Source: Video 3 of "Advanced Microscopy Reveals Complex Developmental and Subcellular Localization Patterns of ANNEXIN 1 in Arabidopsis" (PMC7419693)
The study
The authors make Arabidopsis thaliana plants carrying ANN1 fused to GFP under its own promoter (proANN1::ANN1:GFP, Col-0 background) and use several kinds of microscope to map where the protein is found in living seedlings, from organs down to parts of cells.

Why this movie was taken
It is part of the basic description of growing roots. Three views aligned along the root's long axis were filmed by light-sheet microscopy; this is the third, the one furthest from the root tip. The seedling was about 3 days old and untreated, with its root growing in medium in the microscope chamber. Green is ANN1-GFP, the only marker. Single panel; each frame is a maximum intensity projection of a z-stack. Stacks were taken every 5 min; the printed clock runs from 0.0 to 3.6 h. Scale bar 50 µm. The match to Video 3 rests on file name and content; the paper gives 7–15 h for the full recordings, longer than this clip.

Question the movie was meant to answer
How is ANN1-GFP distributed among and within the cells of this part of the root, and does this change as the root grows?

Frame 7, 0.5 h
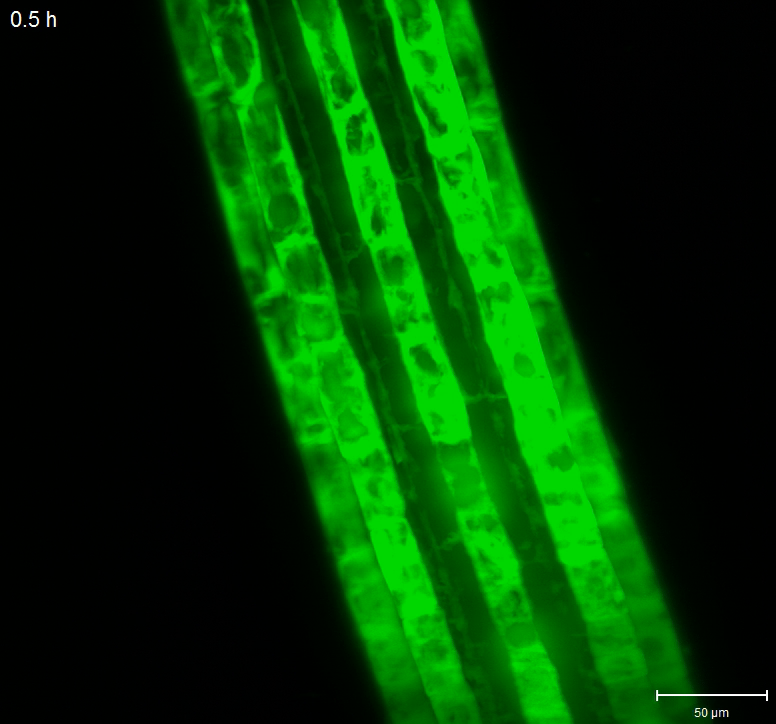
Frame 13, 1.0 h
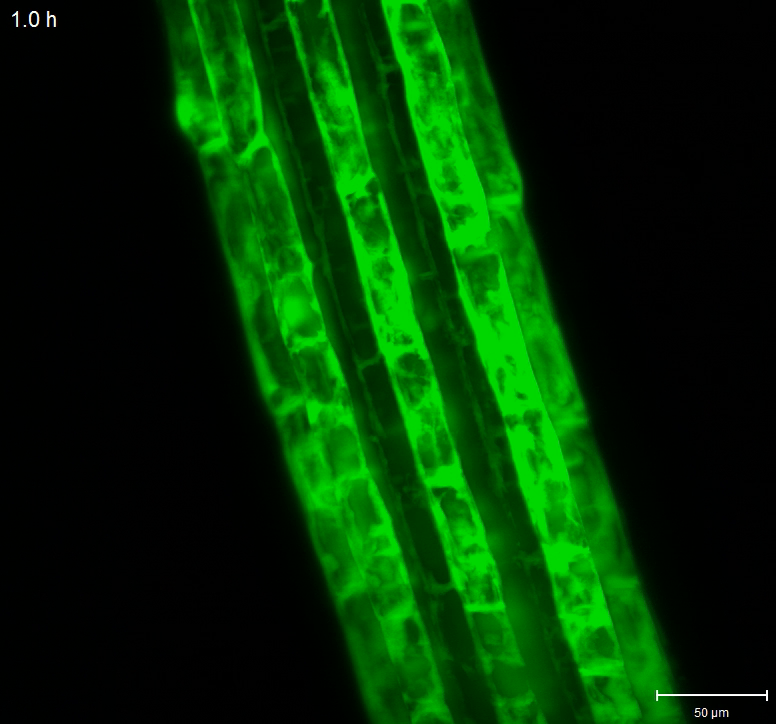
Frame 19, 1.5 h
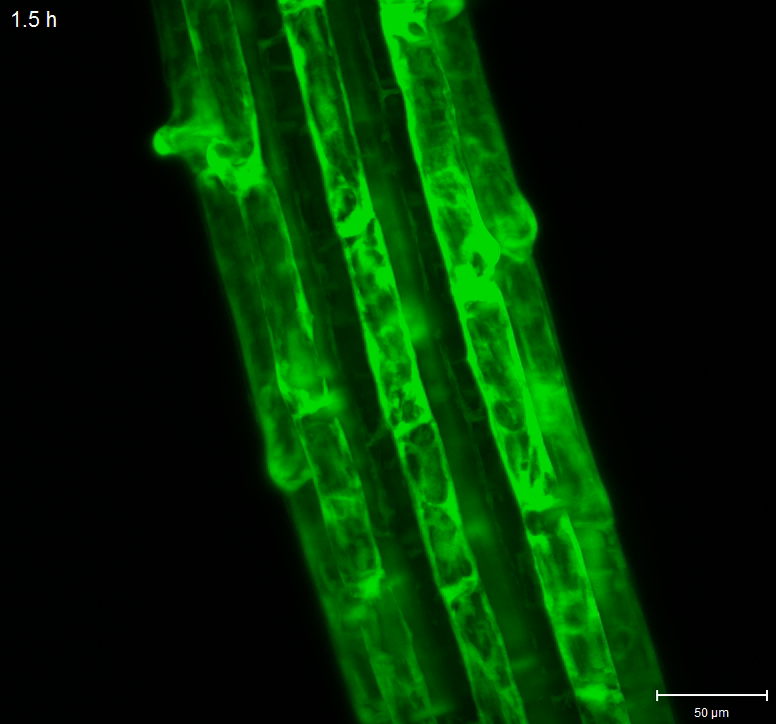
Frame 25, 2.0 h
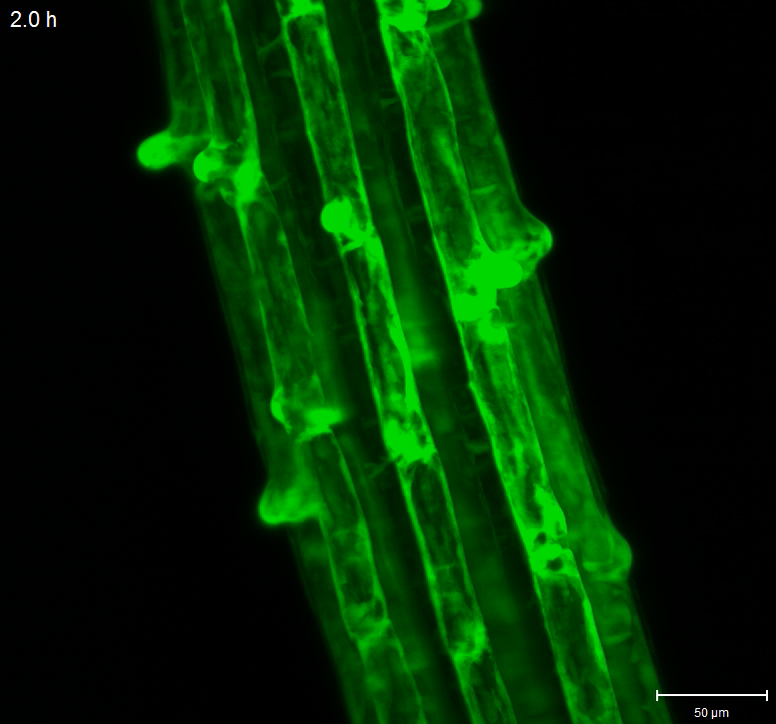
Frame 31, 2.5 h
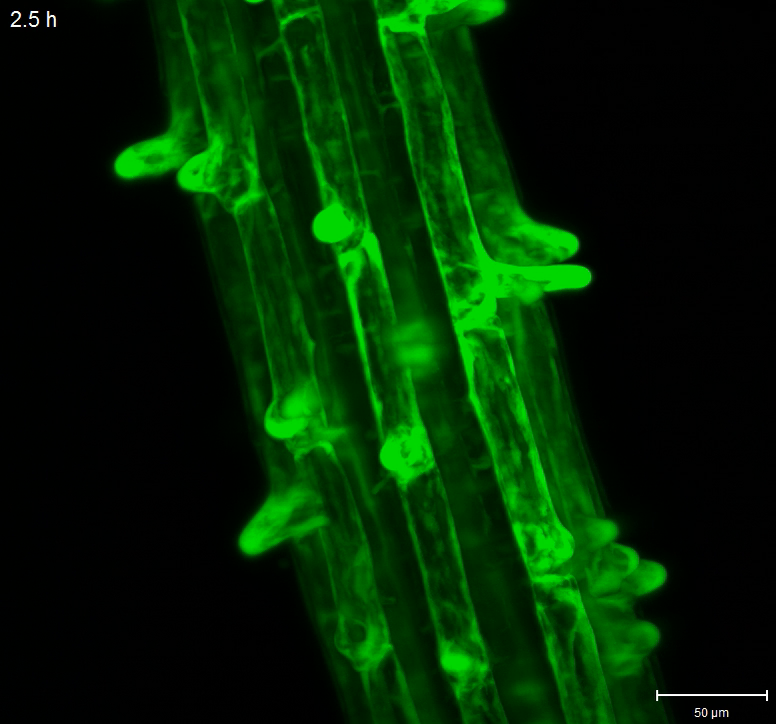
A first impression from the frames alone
A dense ANN1-GFP pool occupies the tipward cell end well before a hair bulge is visible there. Seen: the brightest trichoblast holds a solid ANN1-GFP pool against its tipward end wall by 1.0-1.2 h, and its swelling appears only by about 1.5 h. The central-file cell has a similar dense wedge at its tipward wall from about 1.1 h and again at 1.7 h, but bulges only by 2.3 h. Directly across the wall, the younger cell shows a dark, vacuole-like space, so the pool is one-sided. Known: the hair site lies near the tipward end and ROP-related polarity proteins mark it before bulging. Inference: ANN1 may belong to an early polar state, or may simply follow dense cytoplasm gathering there. The notes stress ANN1 in bulges, not this earlier polarity.

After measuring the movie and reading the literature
Annexin gathers at the future root-hair end
In five of five hair-forming root cells measured (weakly in one), the annexin ANN1 is denser at the root-tip-facing end before the hair bulge can be seen, which the source paper already reports and which may only show where cytoplasm gathers.

What is missing comes first. No second marker was imaged, so whether ANN1-GFP is enriched beyond ordinary cytoplasm cannot be tested here, and non-hair cells were too dim and overlapped to serve as a negative control.

Root hairs arise near the root-tip-facing ('basal') end of hair-forming epidermal cells, the trichoblasts. The first reader saw ANN1-GFP crowd into that end before a bulge appeared. I measured four trichoblasts in this movie and one in Video 4. All five show a tipward excess before the bulge, clearly in four.

The central-file cell C is a clear case. Its tipward end is 1.2-1.6 times as bright as its own shootward end at 0.75-1.2 h, and brighter in 15 of 16 frames; the exception is 0.97 at frame 19. It bulges only at about 2.3 h. The next younger cell in the bright file, A2, has ratios of 1.18-1.86 in 8 of 8 frames from 1.1 h and bulges after 2.1 h. The Video 4 cell holds 1.16-1.69 times its middle over the first 16 min with a flat outline. The step across the wall is one-sided, as described: a dense end faces a dark, vacuole-like space.

The reader's lead example, the brightest cell, is the weak one. At 1.0-1.2 h its tipward end exceeds its own middle only 1.02-1.14 fold. Much of it is at the display ceiling, and its outline begins to move at about 1.35-1.4 h. Its lead is half an hour or less.

The likeliest cause, inferred, is cytoplasm gathering near the hair site. The pool is as broad as the cell end and has dark holes, and in one of five cells it came and went. One free-GFP trichoblast in Fig. S3I looks similar, but that is a single still judged by eye, and free GFP fills nuclei. Persistence for an hour or more in two cells leaves a specific role possible.

The paper already reports the phenomenon: ANN1-GFP relocates to the basal part of the trichoblast 'where the bulge will be formed' (Fig. S5, Video S4), with the nucleus migrating there too. The claim that earlier polarity goes unmentioned holds for the notes, not for the paper. Figs 4 and 6, opened last, add no timing. Other proteins are known to mark the site before bulging. Only lead times, ratios and one cell's dip remain unreported.

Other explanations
1. ANN1 specifically recruited to the early hair site (about 12%). For: correct end and before the bulge in 5 of 5 cells; persists an hour or more in C and A2. Against: no narrow membrane patch is resolved before bulging; pool as broad as the cell end; falls to 0.97 once in C; free GFP looks similar by eye.

2. Clipping or overlap of layers in the projection (under 5% as whole cause). For: 57-90% of the tipward window in A is clipped at frames 13-14. Against: clipping lowers contrast, and the less clipped C, A2 and Video 4 cells still show it.

3. Different brightness of neighbouring cells explains the step at the wall (contributes, chiefly in A, where the excess over its own middle is 1.02-1.14 at frames 13-15). Against as whole cause: C, A2 and the Video 4 cell are brighter at the tipward than at their own shootward end.

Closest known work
Nearest: PMC7419693 (source, opened): same line, same move to the basal end before the bulge. Left as new: only lead times, ratios and one cell's dip.
PMC7496891 (opened; review): ROPs gather at the future hair site before hair formation and ROPGEF3 precedes them. Same place and order; not ANN1.
PMC8364238 (opened): BRK1 and SCAR2 mark the initiation domain, BRK1 also basal end walls. Same end; different proteins.
PMC5877115 (opened): PLDα1-YFP, cytoplasmic, high in trichoblasts before and during hair formation and in bulges, by light sheet. Passages read do not describe a pre-bulge end pool.
PMC2396171 (opened): bulge arises near the basal end; not ANN1.

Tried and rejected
- Comparison across the wall alone: mixes polarity with cell brightness; same-cell comparisons added.
- Right edge of A by threshold: spoiled by the neighbouring file; steepest drop used, noisy after frame 18.
- Non-hair cells as a negative control: viewed, not measurable.
- Video 4 edge from frame 41 on fails; frames 1-30 used.
- Video 2 too clipped; Videos 6, 7, 8 hold no bulge onset.
- Against the reading: A only 1.02-1.14 over its middle at frames 13-15; C 0.98-1.15 over its middle at 10-16 and 0.97 over its shootward end at 19; B 1.01 over its middle at frame 12.

